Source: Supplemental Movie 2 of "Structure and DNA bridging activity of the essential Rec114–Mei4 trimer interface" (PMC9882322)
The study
The authors examine the structure and DNA binding of the minimal complex of the Rec114 C-terminus and Mei4 N-terminus (RM-TDB domain), which are parts of proteins needed to make meiotic DNA breaks. Everything here is purified and in vitro; there are no cells.

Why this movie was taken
To watch the protein meet DNA held in different ways. Four 4.89 µm streptavidin-coated beads (large bright discs) are held by optical traps under flow. Biotinylated phage lambda DNA is stretched between the beads of the top pair and, as a single tether, between those of the lower pair; the tethers meet near the centre. Other DNA molecules dangle, attached to one bead only. The channel holds 20 nM RM-TDB, partly labelled with LD650; DNA is stained with SYTOX Orange. The colour key is not stated; blue is probably DNA and yellow probably protein. Scanning confocal; printed clock 00:00 to 01:03 (apparently min:s); scale bar 2 µm.

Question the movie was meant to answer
Where, if anywhere, does the protein bind over time, and does the arrangement of the tethered or dangling DNA change?

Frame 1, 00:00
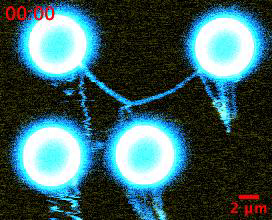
The system is a purified protein–DNA contact assay. RM-TDB, the Rec114 C-terminus joined to the Mei4 N-terminus, comes from proteins yeast needs to make meiotic DNA breaks. Rec114–Mei4 is known to form reversible condensates with DNA (PMC13233820); the test here is what this small module does alone. The experiment offers it three substrates: DNA under tension, a contact between two held tethers, and dangling molecules free to find each other.

At the start, flow already shapes the DNA: molecules anchored by one end stream off the beads in the same direction. The upper tether bends into a shallow V. Its visible path is already 14–15 µm, with both ends hidden in bead glare, so it lies close to lambda's roughly 16.5 µm contour, which the intercalated dye lengthens (PMC4557362). Faint strands at its apex run toward the lower right bead, consistent with the lower tether catching and pulling on it.

The upper tether and the contact show no clear protein signal, so neither has detectably accumulated RM-TDB. The strands below the upper right bead differ: they converge to a point and carry a patch whose protein signal is several times that of the brightest tether DNA. RM-TDB has probably bound and gathered them already, although leakage from crowded, saturated DNA cannot be excluded. Strands below the lower left bead still flutter separately.

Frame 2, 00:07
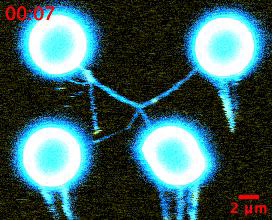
RM-TDB is probably already coating DNA where a dangling strand has joined the upper tether, while the operator pulls on the tether contact. Near the upper left bead, a strand now leaves the tether at a branch point instead of at the bead. Between bead and branch, over more than 1 µm, the tether carries protein signal absent at 00:00, with the DNA beyond still bare; the strand has probably been captured and bridged there. Its free tip also carries a probable protein spot. A small protein-bearing patch appears separately on the right arm.

The lower right bead is caught moving during the scan: it is about 3 µm from its starting position where the lower tether meets it, and farther still when the rest of the bead is scanned. The exposed lower tether climbs from the lower left bead to the upper tether's apex, then descends to the moved bead, supporting a catch. The apex has followed by about 1 µm, but as a snapshot during the pull this cannot separate sliding from uneven stretching. The junction shows no clear protein enrichment.

The remaining dangling strands draw into fewer, narrower bundles, most clearly below the upper right bead, where the brighter signal persists; this fits side-by-side bridging, with flow alignment contributing.

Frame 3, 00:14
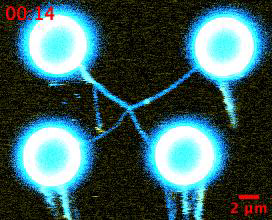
RM-TDB seems to be zipping the captured strand along the upper tether's left arm. The branch point has moved about 0.6 µm away from the bead, protein signal still fills the joined stretch behind it, and the free strand is about 0.6 µm shorter. That match favours pairing with the tether over loss of DNA. The strand keeps its probable protein spot at the tip, now beside the lower tether and perhaps positioned to capture it.

The tether contact has shifted back by nearly 1 µm although the lower right bead is now about 4.3 µm from its starting position. At 00:07 the contact was caught during the pull, so the return is probably relaxation once the bead stopped. The protein-bearing patch on the right arm moves back with the contact, staying about 2 µm from it. Both may have been dragged and released together, but two positions cannot exclude sliding. The crossing still shows no clear protein enrichment, so friction or entanglement could hold it.

Below the upper right bead, the strands merge into one thinner bundle, about 0.5 µm shorter, as expected if bridging zips and begins compacting them, though flow could contribute.

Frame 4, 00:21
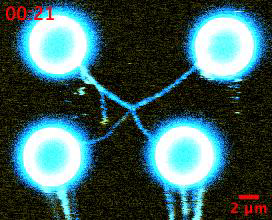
RM-TDB continues to zip the dangling strand onto DNA held between beads. Near the upper left bead, the branch point has advanced about 1 µm along the upper tether toward the contact, while the free part shortens by about 1.5 µm. Protein signal has extended with the branch to about 2.5 µm and stops near it, so the protein appears wherever the strand has joined. The DNA stain itself is no clearly brighter on the joined section, so a second duplex is inferred from the moving branch, not from the staining. The slightly larger shortening leaves room for some compaction. The probable protein spot stays on the retreating tip, and loose DNA beside the same bead now carries another compact, probably protein-rich patch.

The long bundle below the upper right bead has lost its continuous form. Broken streaks remain, reaching about 1.5 µm less far, while protein-rich material now lies against the bead between the bundle's root and the tether anchor. Part of the bundle has probably condensed or swung up there, closer to the held DNA.

With the beads still, the tether contact barely moves and shows no clear protein enrichment. The right-arm patch is weaker and less distinct.

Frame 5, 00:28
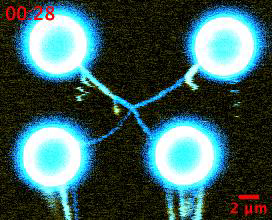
RM-TDB now coats about 4 µm of the upper tether's left arm as the captured strand zips farther. The branch point has advanced about 1.5 µm toward the tether contact, faster than in the last interval, while the free strand has shortened by about 1.8 µm. Protein signal again extends with the branch and falls off there. Bound protein probably bridges the two duplexes and draws in more of the strand. The slight excess shortening and the brighter, compact tip suggest that the end is also condensing.

A second, protein-rich strand or bundle now lies along the right arm beside the upper right bead for nearly 2 µm, with its end still free. The mass seen against this bead at 00:21 is gone, so it has probably been captured by the tether.

Protein also builds up away from the held DNA: its signal on the bundles dangling below the lower right bead rises by about two thirds in this interval. The rest of the right arm, both lower-tether arms and the barely moving contact remain without clear enrichment. Gathered, slack DNA therefore seems a better substrate than a crossing under tension.

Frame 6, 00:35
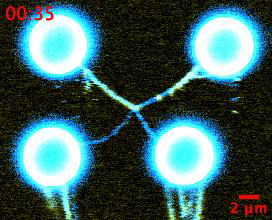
RM-TDB has now finished zipping the captured strand along the upper tether's left arm. The branch point has advanced about 2 µm to the tether contact, no free tail remains, and probable protein signal runs continuously from the bead to the crossing. The contact shows protein for the first time, but probably because the strand's protein-rich tip arrived there; it need not mean that RM-TDB recognises the crossing itself. The DNA stain on the newly coated part falls by about a fifth, although a strand was added. Protein may exclude the dye or take up its emission, so staining cannot count duplexes here.

The right arm seems to repeat the process from its own bead. Its free end has folded against the tether, and the protein-rich stretch has grown to nearly 4 µm. A separate spot lies ahead, with bare-looking DNA between. It could be a new binding site or another contact with the captured strand.

Both arms of the lower tether still lack clear protein in the same solution, which fits a preference for paired duplexes. The contact moves only about 0.3 µm, so zipping adds little detectable pull on the held DNA.

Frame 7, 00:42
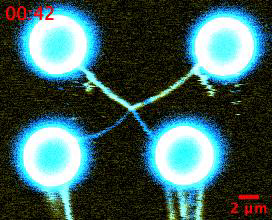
RM-TDB now nearly covers the upper tether's right arm. The protein-rich stretch has grown from the bead to about 5.5 µm, taking in the position of the separate spot. Protein also extends about 1.5 µm past the contact onto this arm, leaving a bare-looking gap of about 0.8 µm.

The cause is less clear than on the left. A captured strand zipping along the tether would explain the growth, but no branch is visible, and the DNA stain on the middle of the coated arm has fallen by about a third and is now weaker than in the bare gap. Dye exclusion, energy transfer from the dye to LD650, or lower tension could hide an added strand; protein spreading along the original tether is an equally open reading. The same choice applies to protein crossing the contact from the left arm.

Both lower-tether arms still lack clear protein and keep their DNA stain, so photobleaching does not explain the loss, and protein at the junction does not readily spread onto them.

A protein-rich strand, about 3 µm long, now hangs from beside the upper right anchor. It may be the DNA that lay along the bead, or the end that seemed folded against the tether. The contact shifts less than 0.5 µm toward the left arm; sliding or zipping tension could cause this.

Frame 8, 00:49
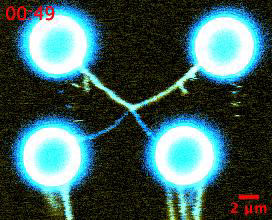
RM-TDB is now probably zipping another dangling DNA onto the already protein-covered right arm of the upper tether. The strand that hung free beside the upper right bead is gone from that position. A branch now leaves the arm about 2.4 µm from the bead, with only about 1.3 µm of protein-rich tail still loose. Between bead and branch the DNA is thicker and its stain much brighter than on the coated arm beyond, as expected if this strand has been added there. How many duplexes it joins is unclear, because the coated arm beyond the branch stains more weakly than bare tether. An advance of more than 2 µm in 7 s is similar to the left arm's fastest zipping, though the frames miss the capture itself.

The bare-looking gap near the contact has narrowed and partly filled, but protein there is still about half that on the neighbouring DNA. Captured strands may be meeting there, or binding may be spreading cooperatively. The contact stays nearly still, and both lower-tether arms remain without clear protein, so protein at the junction still does not invade them.

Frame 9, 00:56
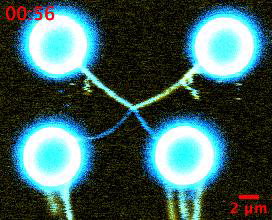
Zipping on the upper tether's right arm has stalled, and DNA bound there by RM-TDB now looks more tangled. The branch point has not advanced toward the contact and may have slipped back about 0.4 µm, while the loose, protein-rich tail has grown from about 1.3 to 2.2 µm. Between branch and bead, the bundle has become an uneven, protein-rich cluster with a small side loop. Another dangling strand from this bead has probably joined, adding its own tail. Partial peeling of the earlier strand is the alternative, so steady zipping is not established.

Beyond the branch, the last gap has filled, and protein signal is now even down to the contact. The DNA stain in the middle of this arm is only about half its level before coating. The filling therefore does not show that paired DNA lies there; spreading along the tether would look the same. The contact barely moves, and both lower-tether arms remain without clear protein and keep their DNA stain after nearly a minute, so RM-TDB still shows little detectable binding to them, even right beside a coated bundle.

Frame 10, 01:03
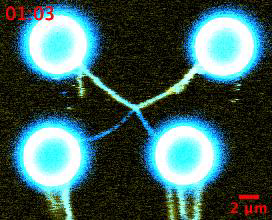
RM-TDB has now drawn the last loose tail on the right arm into the bundle, so the stall I described was only temporary. The roughly 2 µm free tail and side loop are gone. In their place, a compact mass rich in both DNA and protein sits about 1 µm farther from the upper right bead than the old branch, with its protein-rich front pointing toward the contact. The tail has probably zipped on while also folding onto itself, because the front's advance of nearly 2 µm comes with a clear thickening. Loss of the tail would not explain the added DNA there. The arm bends at the mass, perhaps from flow drag.

The protein-rich strand beside the upper left bead still hangs free, so capture also depends on chance contact.

The contact shifts only about 0.3 µm toward the right arm, and both lower-tether arms still lack clear protein. Over the minute, RM-TDB accumulates most clearly where DNA is seen to join or bundle. The thinly stained part of the right arm is the exception: it is coated, but a partner duplex there is not shown.

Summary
Purified RM-TDB accumulates where DNA gathers, apparently bridging duplexes and drawing loose molecules onto held DNA. At 00:00 the dangling DNA streams in the flow and the upper tether shows no clear protein, though converged strands below the upper right bead probably do. By 00:07 a strand has joined the upper tether's left arm, with protein on the joined stretch and at its tip. By 00:14 the lower right bead has been moved about 4.3 µm, exposing the four-armed contact. From 00:07 to 00:35 the branch point runs to the contact with protein behind it, leaving that arm covered. Protein grows along the right arm from 00:28, nearly covers it by 00:42 and fills the last gap by 00:56. Another strand joins at 00:49, pauses at 00:56 and is a compact mass by 01:03. Dangling bundles on the lower beads gain protein throughout, about threefold or more on the lower beads. The lower tether stays without clear protein. Bridging is inferred from moving branch points, since individual duplexes are not resolved and DNA stain falls where protein loads.

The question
The movie answers this partly. RM-TDB binds dangling DNA and the upper tether, most clearly at 00:28, 00:35, 00:49 and 01:03. It shows little detectable binding to the single lower tether, and signal at the crossing appears only when coated DNA arrives at 00:35. A lone tether in a companion movie also gains no protein along its length for over a minute, although conditions there are not confirmed. Dangling DNA clearly rearranges: strands bundle, zip onto the upper tether and partly condense (00:07 to 01:03). The tethers keep their crossed layout; the large early change accompanies bead movement. It remains unclear whether every coated stretch holds paired DNA, especially the right arm, because some captures occur between frames or in bead glare, and the colour assignment is inferred.

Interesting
1. The left branch point advances about 0.6, 1, 1.5 and 2 µm in successive 7 s intervals (00:07 to 00:35). Zipping may accelerate as protein loads, though flow, or falling resistance as the free strand shortens, could contribute. Confidence is high that it advances, moderate that it accelerates. Faster imaging at several flow rates and protein concentrations would test this.

2. Protein-covered upper DNA meets the lower tether at the contact, yet protein does not visibly spread onto it through 01:03. The right arm's DNA stain drops by a third to a half on coating, while the bare lower right arm stays steady. RM-TDB may need a parallel partner duplex, with dye excluded or quenched by energy transfer to LD650; spreading on the upper tether alone, or a difference in tension, could also explain it. Confidence in the boundary is high, in its cause low. Bringing two tethers parallel at controlled tension, beside a single tether at the same tension, with unlabelled protein for comparison, would separate these.

3. Probable protein appears early at a free DNA tip (00:07 to 00:14). Slack ends may fold back and pair with themselves, seeding condensates; direct end binding is an alternative. In a companion movie showing only protein, a brightening spot below a bead moves about 2 µm toward it in 72 s, several times slower than zipping here, as end condensation might. Confidence is low. Comparing free ends with slack internal loops, and blocked with unblocked ends, would help.

